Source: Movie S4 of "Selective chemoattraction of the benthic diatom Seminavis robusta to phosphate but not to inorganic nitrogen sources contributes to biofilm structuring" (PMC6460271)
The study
The authors starve the benthic diatom Seminavis robusta (strain PONTON36, cells about 24 µm long) of silicate, phosphate or nitrogen. They then film the cells with nutrient-loaded or control beads to test whether and how their movement depends on nutrient sources. These diatoms glide on surfaces, moving backward and forward with sporadic turns.

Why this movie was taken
It is the control for the phosphate-bead assay. Cells were grown without phosphate for 5 days, then given aluminium oxide beads (nominally 63–200 µm) prepared with water instead of phosphate solution. The single greyscale panel is labelled "Control bead", with the bead near the middle. Cells appear bright on a dark background; the paper describes no added stain or marker, and the exact imaging mode is not stated. The printed clock (min:s) runs from 00:00 to 60:00 over 361 frames, so about 10 s per frame. Scale bar 100 µm.

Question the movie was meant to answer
How do phosphate-starved cells move and distribute themselves around a bead without added phosphate during 1 h?

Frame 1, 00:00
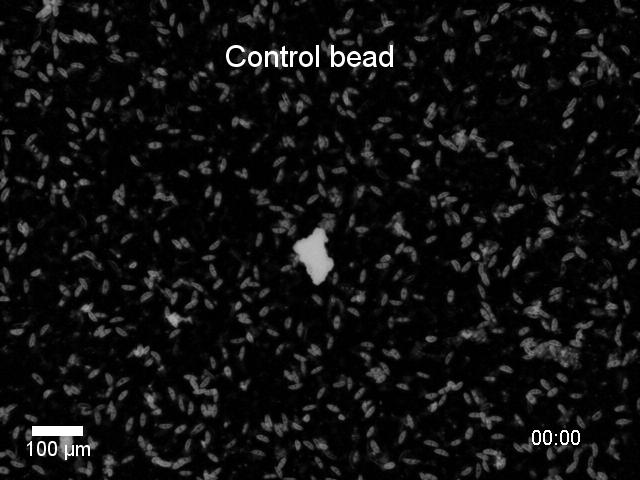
Phosphate-starved *Seminavis robusta* cells form a sparse community on the surface around a bead that carries no added phosphate. Each spindle-shaped cell is a diatom in a silica shell. In raphid diatoms like this one, gliding is thought to depend on adhesive polymers secreted through the raphe, a slit in the shell, and pulled along by actin and myosin beneath it. The force acts along the raphe, so cells shuttle back and forth along their long axis, and turns reorient them. A cell could find nutrients by biasing its reversals, speed or turns. This control asks what starved cells do when the bead offers only a surface and an obstacle, so that any gathering at a phosphate bead can be attributed to the phosphate.

At the start, the cells are scattered throughout the field with their long axes in all directions, and they show no obvious halo or depletion around the bead. Patchiness already exists: many cells lie in side-by-side pairs, short rows or brighter clumps far from the bead, perhaps sister cells or cells held by shared mucilage. A few faint, hollow outlines are probably empty shells or dying cells. One frame cannot show which cells are gliding, so this distribution is the baseline.

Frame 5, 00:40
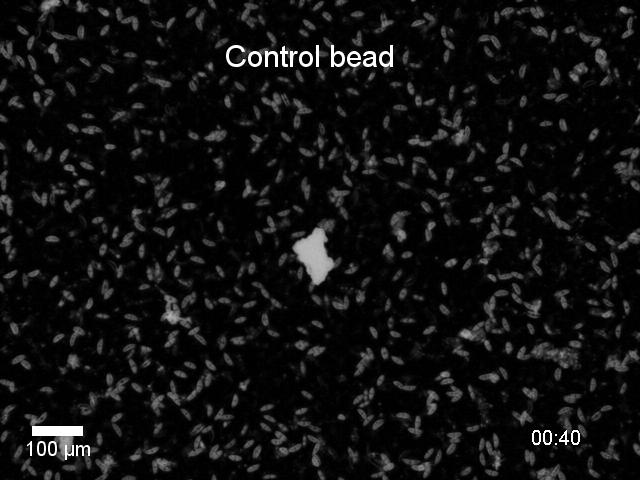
The starved cells are gliding vigorously, so five days without phosphate has not stopped their motility machinery. The cells' arrangement is rewritten from one 10 s frame to the next, while the bead, debris, some faint hollow shells and about a fifth of the well-separated intact cells stay in place. Cells are rearranged rather than shifted together, so active gliding explains this better than stage drift or water flow. Most must cover roughly a cell length or more in 10 s, at least a couple of µm/s, but at this density individual paths and reversals cannot be followed reliably.

Most of the pairs and rows I suggested might be sisters or mucilage-bound cells break up within 10 s, so they are mainly passing contacts. A few clumps persist, such as the bright one down and left of the bead, where cells come and go at the edge, probably around sticky debris. The cells show no build-up at the bead, as expected from undirected movement, though 40 s is too short to exclude a slow bias.

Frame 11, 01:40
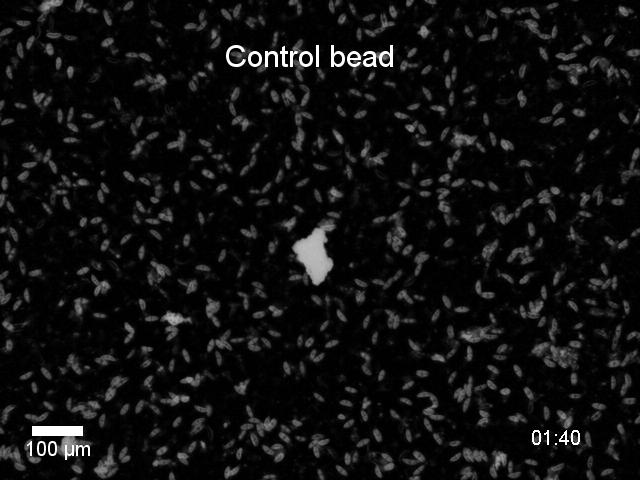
The starved cells keep gliding and mixing without any visible gathering at the bead. Neighbours change with every 10 s frame, with no sign of slowing over the minute. Cells touch the bead's edge and leave: the one beside its lower right flank at 00:40 is gone by 01:40, and no ring replaces it. Contact with bare aluminium oxide therefore does not seem to hold cells for long, though a weak bias would need counting or tracking to detect.

The lasting clumps stay in place while cells around them turn over, supporting fixed debris or mucilage as their core. The bright clump below and left of the bead loses its projecting cells, leaving a compact centre. Farther to the lower right, cells form a curved file at nearly the same spot from 01:20 to 01:40, perhaps steering around a faint obstacle. Such local traps and obstacles can create patchiness without a nutrient cue.

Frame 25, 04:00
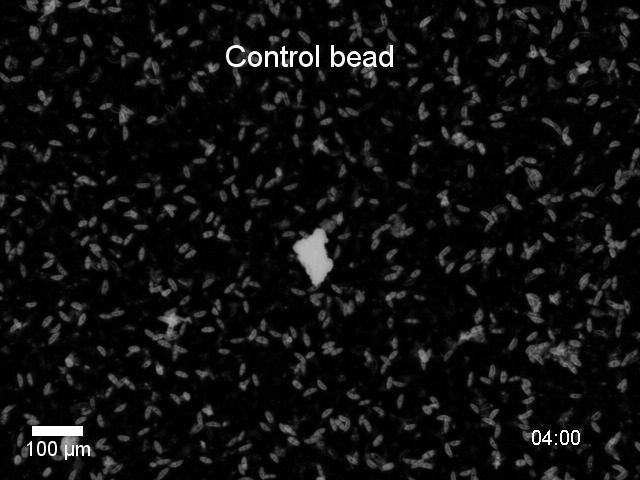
The starved cells are still gliding and exchanging neighbours at 04:00, more than two minutes on, with no obvious slowing and no ring around the bead. A few cells lie loosely just below it, but similar small groups form and dissolve elsewhere, so this looks like chance encounter rather than attraction to bare aluminium oxide.

Not every cell takes part. About a quarter of the well-separated cells keep their position and orientation over any 10 s, and a smaller set, including an intact-looking one below and to the right of the bead, holds still throughout. They may be paused, firmly stuck or dead; lack of movement alone cannot distinguish these.

The elongated clump farther to the lower right stays anchored but changes outline: it is compact around 03:10, then has a tail pointing down and left from 03:40. A faint elongated body already lay there in the first minutes, so cells probably bridge and leave a fixed strand or patch of debris. The curved file noted earlier has broken up, so any obstacle there holds cells only briefly.

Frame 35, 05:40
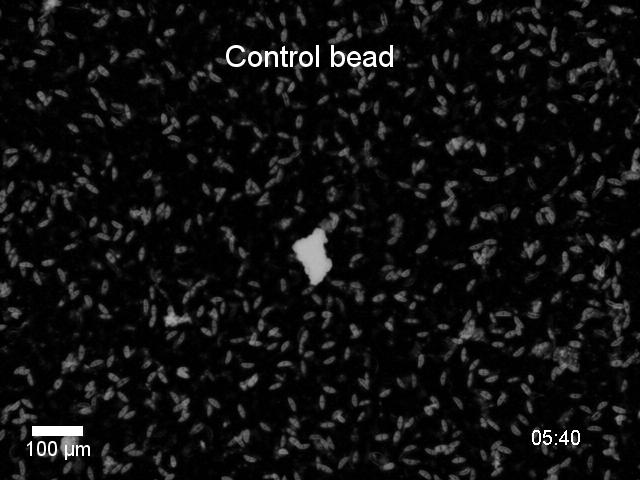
Most starved cells keep gliding and exchanging neighbours through 05:40, and they still form no lasting ring around the bare bead. The share of well-separated cells holding still over 10 s has crept up, from about a fifth in the first 40 s to nearly three in ten, so some cells have probably begun to pause. The loose scatter of cells below the bead has been largely replaced by a similar one, as expected if most cells pass through rather than stay.

The cells' traffic at the anchored clumps is clearer now. Around the bright core below and left of the bead, cells cluster at 04:00, project outward like spokes around 05:20, and are fewer again by 05:40. A faint strand runs from this core to a smaller patch up and to its left and stays in place while cells pass, so mucilage or fibrous debris probably links the two. Cells may lodge there and free themselves by reversing, though 10 s sampling cannot show individual reversals.

At the elongated clump to the lower right, cells have left the tail and its faint fixed base remains, while the broad patch beyond it looks thinner. Departing cells can explain both changes.

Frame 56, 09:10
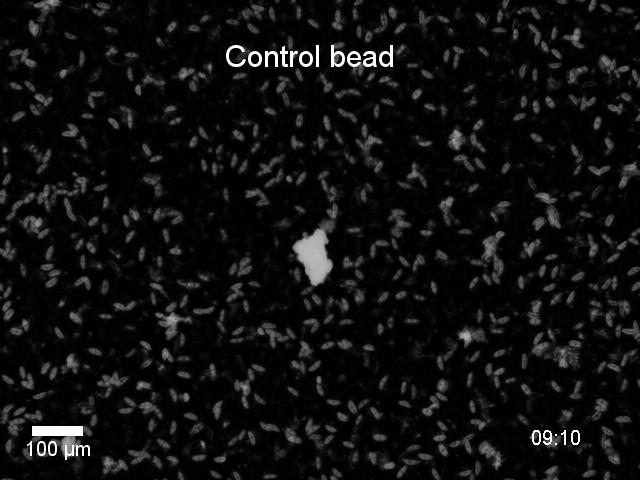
More of the starved cells are now stopping: about a third of the well-separated ones hold position and orientation over 10 s, against a fifth in the first minute. The rest keep gliding and reshuffling through 09:10, and the bare bead still gathers no halo. Stopping is equally common near the bead and far from it, so aluminium oxide is unlikely to be the cause. One cell just below the bead's lower tip keeps its station while others pass it and the lower right edge, but no layer builds up.

Gathering elsewhere is repeatedly reversible. At the bright core below and left of the bead, cells radiate outward around 06:20 and a short chain extends toward the bead at 06:50. The core is compact again by 08:40, then has cells splayed around it at 09:10. This fits brief lodging on a sticky anchor better than steady recruitment. To the right of the bead, a compact group becomes an elongated file by 08:00 and is still drawn out at 09:10. Its cells may share a mucilage strand, though no strand is resolved.

Some cells have come to rest during the movie: one well below and right of the bead turns and settles at about 05:40, and one far to the upper right parks at about 07:40. Stillness therefore need not mean death.

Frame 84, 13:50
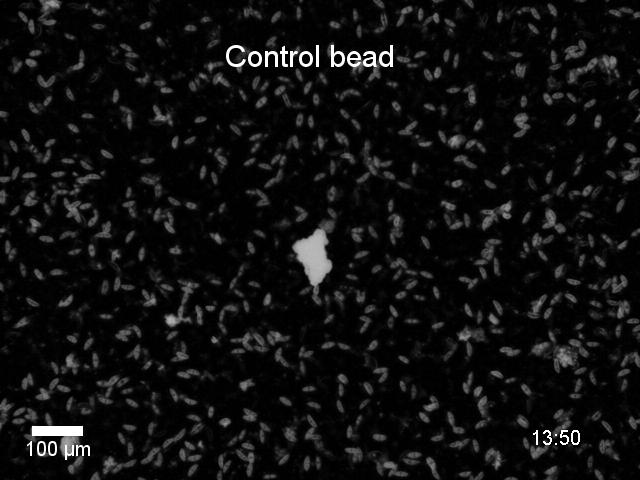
The starved population is slowing as a whole: nearly half of the well-separated cells now hold still over 10 s, and many more have parked for minutes. The others keep gliding, meeting and separating through 13:50, and no halo forms around the bare bead. A short chain stands off the bead's upper right at 10:40 but has gone by 11:30, and at 13:50 one cell touches its lower tip. Such visits leave no layer, while the parking is spread over the whole field, so the pause is not a response to contact with aluminium oxide. Its trigger is not shown; recovery from handling, illumination or an internal rhythm are guesses.

Cells also gather briefly away from the bead. Left of it, several pack into a side-by-side raft at 11:30 that loosens by 12:20, so any adhesion between them is probably weak. The drawn-out file to the right also loosens, weakening my suggestion of a shared mucilage strand.

At the bright core, the splayed cells leave by 10:00 and expose a short sideways arm that holds its place through 13:00, probably debris or mucilage. A new chain rises beside it at 13:50. Below the core, an upright and a horizontal cell have come to rest in an L shape by about 10:00 and stay there.

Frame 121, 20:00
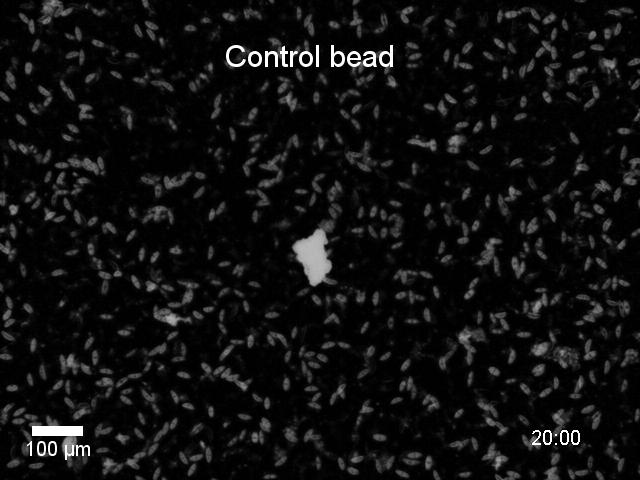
About half of the well-separated starved cells now hold still from frame to frame through 20:00, more than double the opening share, while the rest keep gliding and exchanging neighbours. The pause is field-wide, and the bare bead still gathers no halo. Off its upper right a file is longest at 18:00; by 19:00 the passing cells have left and a parked cell or two remain, still at 20:00. A longer chain above and to the right of the bead at 14:50 is gone by 15:50, so moving cells still form chains that break up within about a minute.

Parked cells can seed gatherings. Above and to the left of the bright core, three cells rest in a row throughout; others join them at 14:50, leave by 15:50, and arch over them again by 20:00. A sticky patch is a possible cause, though cells may simply run up against stationary neighbours. A nearby upright cell also holds its place while others come and go.

At the core, the rising chain has gone by 14:50, supporting temporary lodging. Its sideways arm persists, while cells extend up and left by 20:00.

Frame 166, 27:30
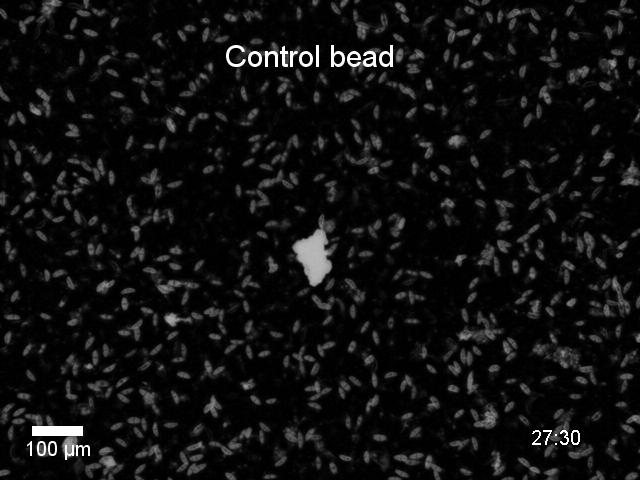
The starved cells reach their quietest phase: around 23:00 some 56% of the well-separated ones hold still over 10 s, and the rest go on gliding and trading neighbours. The lull is as deep far from the bead as beside it, and the bare bead has gained no halo, so it reflects the state of the population rather than the bead. The trigger is not shown. In other work on this species the motile share responds to silicate supply [PMC4742965], so it is a regulated property, but nothing visible is added here.

The stationary cells are not one fixed set of dead or stuck cells. Far to the upper right of the bead, a cell parked since about 08:40 glides away at 24:40, and another parked since about 14:20 has gone by 27:20. Meanwhile other cells stop: below and right of the core, two have settled as a V on a faint forked strand by about 20:20. Arrivals and departures are nearly balanced, as expected near the turning point.

The lower-right anchors still trade cells. The broad granular patch gains an extension toward its neighbouring clump by 25:00, but this has shrunk by 27:30, probably because cells lodged and left. The arc above and left of the core has lost its bridging cells, while the parked row beneath it remains.

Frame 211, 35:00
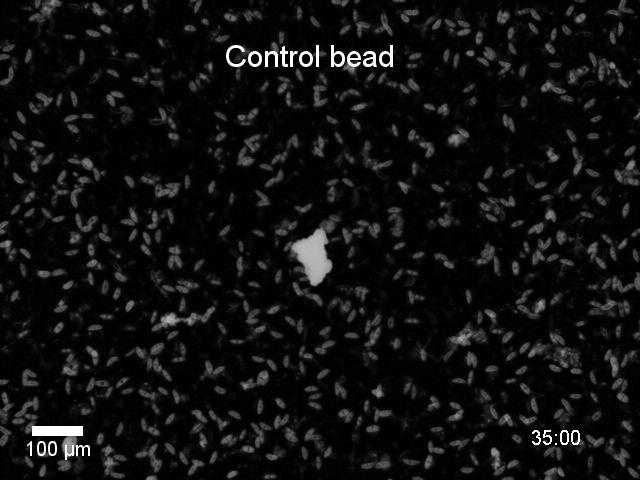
The starved cells begin to move again: the share holding still over 10 s falls to about half, and departures from long rests now outnumber new stops. Two cells that had parked early, one far to the upper right since about 07:40 and one well below and right of the bead since about 05:40, both leave around 34:40. Their long immobility was therefore a reversible pause or temporary adhesion, not death. The bare bead has no halo after more than half an hour. A few cells lie near its left side and above it, with others scattered below. Below the bead, cells briefly stack side by side at 31:20 and have largely separated by 32:30, which fits passing contacts.

The bright core shows how an anchor can organise traffic. Its sideways arm persists, and between 33:40 and 35:00 cells join its free end in a short chain extending toward the bead. They probably follow or catch on mucilage or debris; a similar chain earlier was short-lived, so this need not be directed migration.

Farther down and left, a group packs together at 32:30, spreads sideways by 33:40 and thins by 35:00. The V-shaped pair on the forked strand below and right of the core stays put.

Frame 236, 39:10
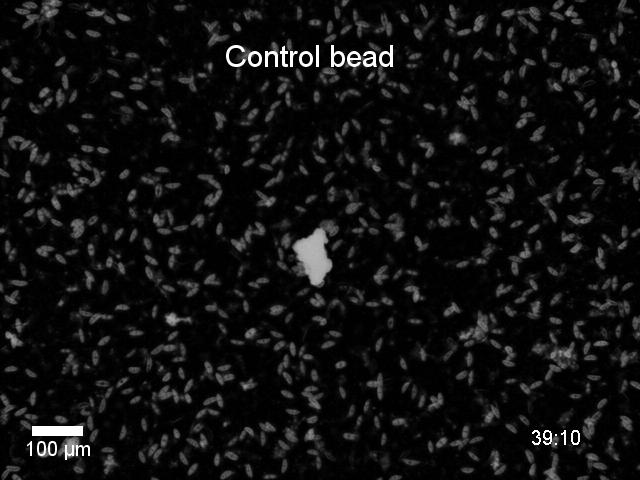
The starved cells continue to recover: just under half of the well-separated ones now hold still over 10 s, fewer than at the lull, and the rest glide and exchange neighbours through 39:10. The bare bead has no halo. Cells touch its lower tip at 37:50 and project from its lower right flank at 38:30, but both contacts are gone by the next view. Not every contact is so brief: one cell lies against the lower left flank from about 36:00, and a loose group has just formed around it at 39:10. Since cells park anywhere on the surface, one at the bead is no sign of attraction.

The chain I described at the bright core proves short-lived. By 35:40 it has contracted to cells bunched at the end of the sideways arm, with others lodged beneath and beside the core. The arm is bare at 36:00, holds cells again at 36:20 and is bare at 36:40, so cells are probably caught briefly on fixed material, not recruited toward the bead.

Cells also line up in a curved file in open space below the bead at 38:30, and it has broken up by 39:10. Collisions and brief following could make such files without a chemical cue. The V-shaped pair still holds its place.

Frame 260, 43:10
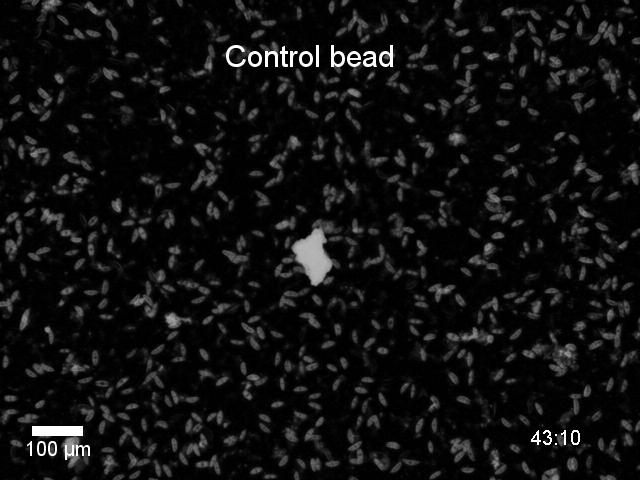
The starved cells keep returning to motion: about four in ten of the well-separated ones now hold still over 10 s. The V-shaped pair shows it directly. Both cells, parked on their forked strand since about 20:20, have left it around 40:30, and the bare strand remains. Such a strand can hold cells for twenty minutes without immobilising them for good.

The bare bead has no halo, but a few cells rest at its edge. The loose group to its left at 39:10 has broken up except for a cell against the lower left flank, and by 43:10 single cells have also settled at the upper right flank and the lower right edge. Cells farther out are no denser than before, so settling on contact explains this better than attraction.

At the bright core, cells crowd the sideways arm and the underside at 40:30, and the arm is bare again by 41:10. One cell lies across its free end at 42:30, and others bunch on the core's upper left by 43:10. Above and left of it, cells link into a vertical file by 41:10 that shrinks by 41:50 and disperses by 42:30. It passes near faint, fixed hollow shells, which probably snag or steer cells. The elongated lower-right clump spreads into a sideways row, probably as cells join and leave its edges.

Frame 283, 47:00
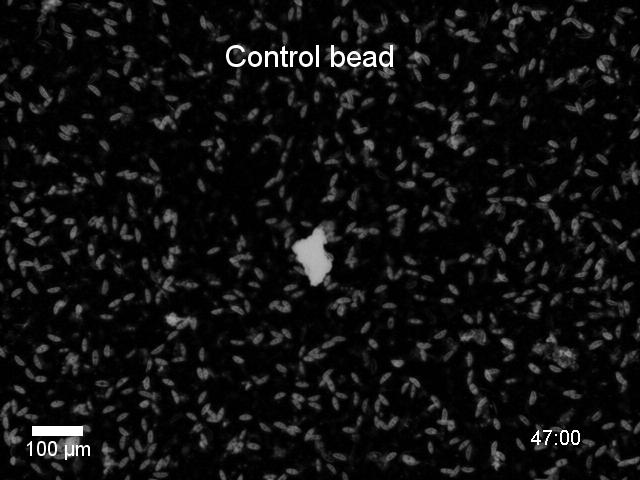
The starved cells glide more widely again, with just under four in ten of the well-separated ones holding still over 10 s. The bare bead still has no halo, though three single cells stay at its edge through 47:00, one each at the lower left flank, lower right edge and upper right flank. Only the strip within about 25 µm of its surface is fuller than in the first half hour, by a few cells; the surface beyond is not. Adhesion or obstruction on contact fits so narrow a strip better than a chemical gradient. Cells are sparse above and to the left of the bead at 47:00, but the gap lies on one side only, so uneven mixing explains it better than repulsion by aluminium oxide.

At the bright core, the cells bunched on its upper left disperse by 43:50, exposing the sideways arm. A cell stands across the arm's free end at 45:00, and cells crowd that end again at 47:00, so the arm probably keeps snagging passing cells. Well below the core, upright cells lie side by side at 45:00, but this row is gone by 45:40, when a tight clump nearby has formed; that too loosens by 46:20. The L-shaped pair just below the core remains parked. The lower-right sideways row contracts by 44:30, again showing reversible lodging.

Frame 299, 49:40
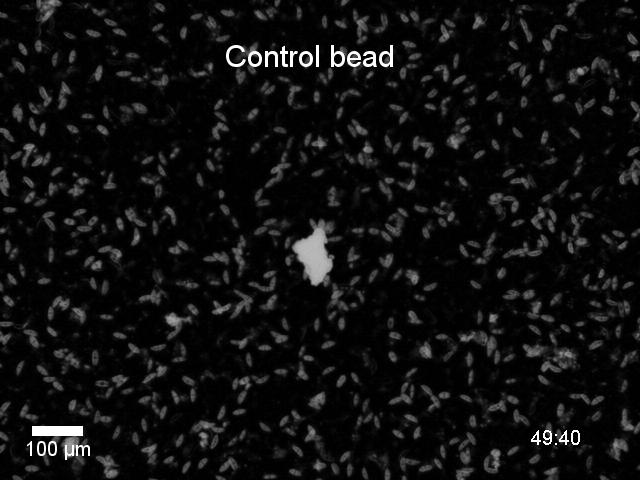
The starved cells are still gliding and regrouping at 49:40, with a little over a third of the well-separated ones holding still over 10 s, and the bare bead still has no halo. Cells have partly refilled the gap above and to the left of the bead, some in a loose diagonal file, which supports uneven mixing over repulsion. A compact group just above the bead at 47:30 has loosened by 47:50. The cell that had rested against the lower left flank for over ten minutes is gone by 49:10, while those at the upper right flank and lower right edge remain, so contact with aluminium oxide can detain single cells for minutes yet is reversible.

At the bright core, cells leave the arm's free end, gather beneath the core by 48:20 and have thinned by 48:50. A cell or two now curve under the arm, so it probably still snags passers-by without keeping them. To the left of the core, cells bunch tightly at 48:20 and spread apart by 49:10, with a new arc nearby at 49:40. Cells therefore meet and separate within a minute even far from the bead. The L-shaped pair below the core stays parked.

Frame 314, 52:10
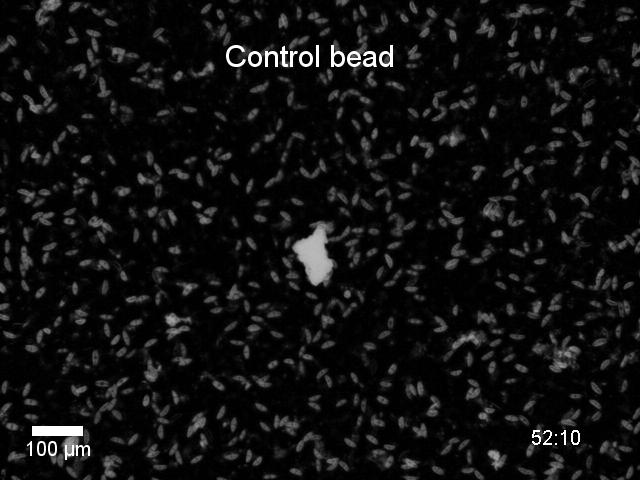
The starved cells are still gliding and regrouping at 52:10, with about a third of the well-separated ones holding still over 10 s, and the bare bead still has no halo. The short line extending from its upper right flank consists largely of parked cells: one touching the flank since about 43:00 and two resting beyond it. The loose arc off its lower right side is new. Resting cells are common across the field, so neither is evidence of attraction.

Cells pack side by side between the bead and the bright core at 50:00 and have separated by 51:00. At the core, a cell lies at the arm's free end at 50:00, one curves under the core at 50:30, and two lie side by side beneath it at 51:00 and again at 52:10. One of these rests just below the core throughout, so mainly its companions change. That turnover within tens of seconds suggests the arm obstructs or weakly snags passing cells. Farther left, a branching line at 50:30 is gone by 51:00.

Below and left of the core, an upright cell and a horizontal one keep their positions and orientations throughout. Both took up these positions during the movie, the upright one by about 12:00, so they are cells that stopped. Above and left of the bead, cells again form a file near the earlier one, perhaps along an unresolved strand or by chance.

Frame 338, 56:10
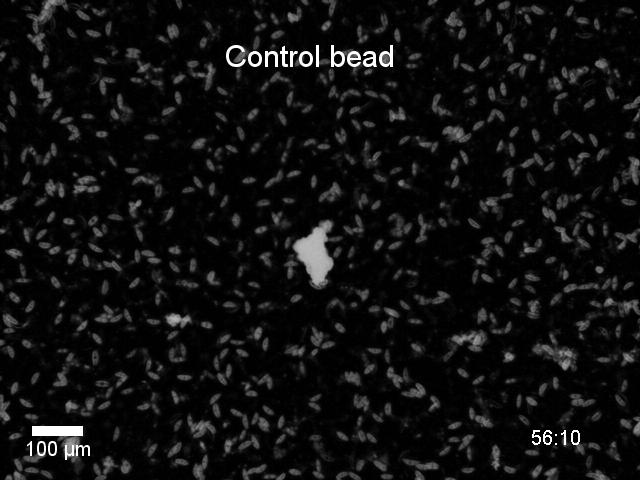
The starved cells are still gliding and regrouping at 56:10, with about a third of the well-separated ones holding still over 10 s; the recovery of motility has slowed to a plateau. The bare bead still has no halo. The line at its upper right has thinned as one parked cell leaves around 54:00, but the cell touching the flank and another beyond it stay. A different cell curves against the lower tip at 56:10. Brief visits and longer rests therefore both occur at aluminium oxide, as they do elsewhere.

At the bright core, cells hook beneath it and one crosses the arm's free end at 52:50; the arm is bare again by 53:30, though cells remain beneath. Cells then lodge on its left side by 54:10, only one is left on top by 54:50, and by 56:10 others form a short row leading to its left side. Each side of this fixed material probably snags cells in turn, mostly without keeping them.

A tight bundle to the upper left of the core at 53:30 is gone by 54:10, so it was probably another brief encounter. The upright and horizontal cells below the core stay put. Above and left of the bead, the file has largely dispersed, leaving a faint upright form that may be fixed material where cells catch.

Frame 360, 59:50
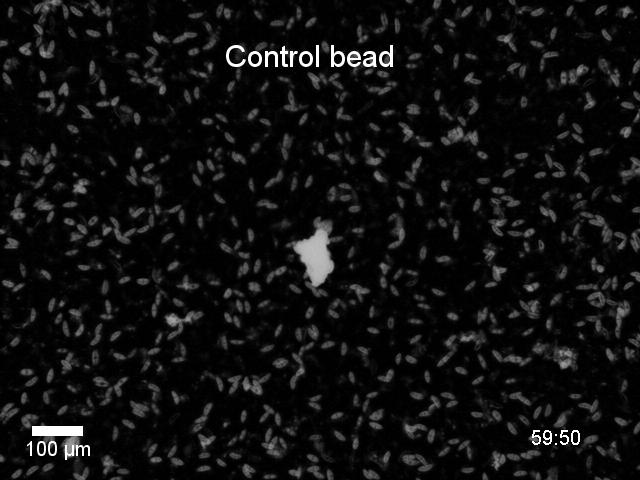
The starved cells are still gliding and mixing at 59:50, with about a third of the well-separated ones holding still over 10 s: far fewer than at the mid-hour lull, but more than in the first minute. The bare bead has no halo. The cell curved against its lower tip has gone by 57:20, other cells visit that tip, and one cell stays against the upper right flank. After almost an hour, bare aluminium oxide has held a few single cells at its edge but drawn no visible layer, though a weak bias would still need tracking. Gliding without external phosphate probably draws on internal reserves.

At the bright core, cells lodge around it at 56:50 and beside the arm's free end at 57:20, leave the arm bare by 58:00, and extend from its end again by 59:50. The elongated lower-right clump thins, refills by 58:40 and is faint by 59:10, so most of its bulk is probably transient cells on a small anchor. A winding chain and a packed row form below and left of the bead by 59:50. The forked strand that once held the V-shaped pair is bare of them, while the L-shaped pair below the core and the upright and horizontal cells to its lower left remain parked.

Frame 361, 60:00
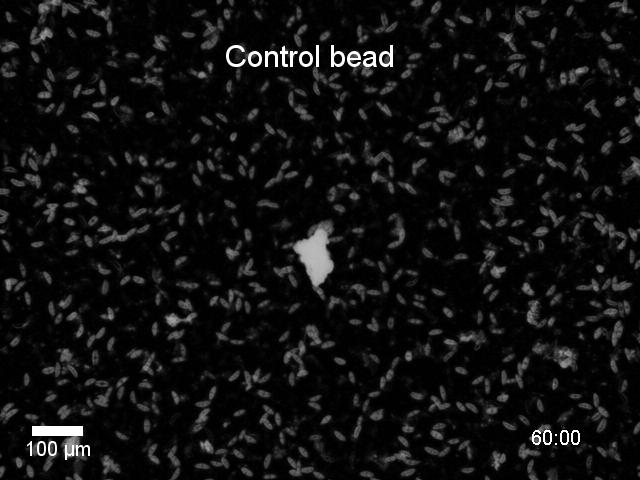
The starved cells are still gliding at the end of the hour: in this last 10 s most again change position, orientation or neighbours, while the bead, anchored clumps and roughly a third of the well-separated cells stay put. That still share was about a fifth in the first minute and peaked above half near 23:00, so the population went through a long lull and has recovered most, but not all, of its opening activity. The bare bead ends without a halo, with a few cells by its lower left flank, lower tip and upper right flank.

Contacts elsewhere remain brief for the moving cells. The packed row below and left of the bead loosens and the winding chain there is rearranged. Cells above the granular patch form a short side-by-side stack. The elongated lower-right clump keeps its small core.

Starvation and a bare surface therefore produce no visible gathering, giving a baseline against which accumulation at a phosphate bead can be judged. They do not produce constant motility, so speed or activity comparisons between beads must allow for field-wide pauses.

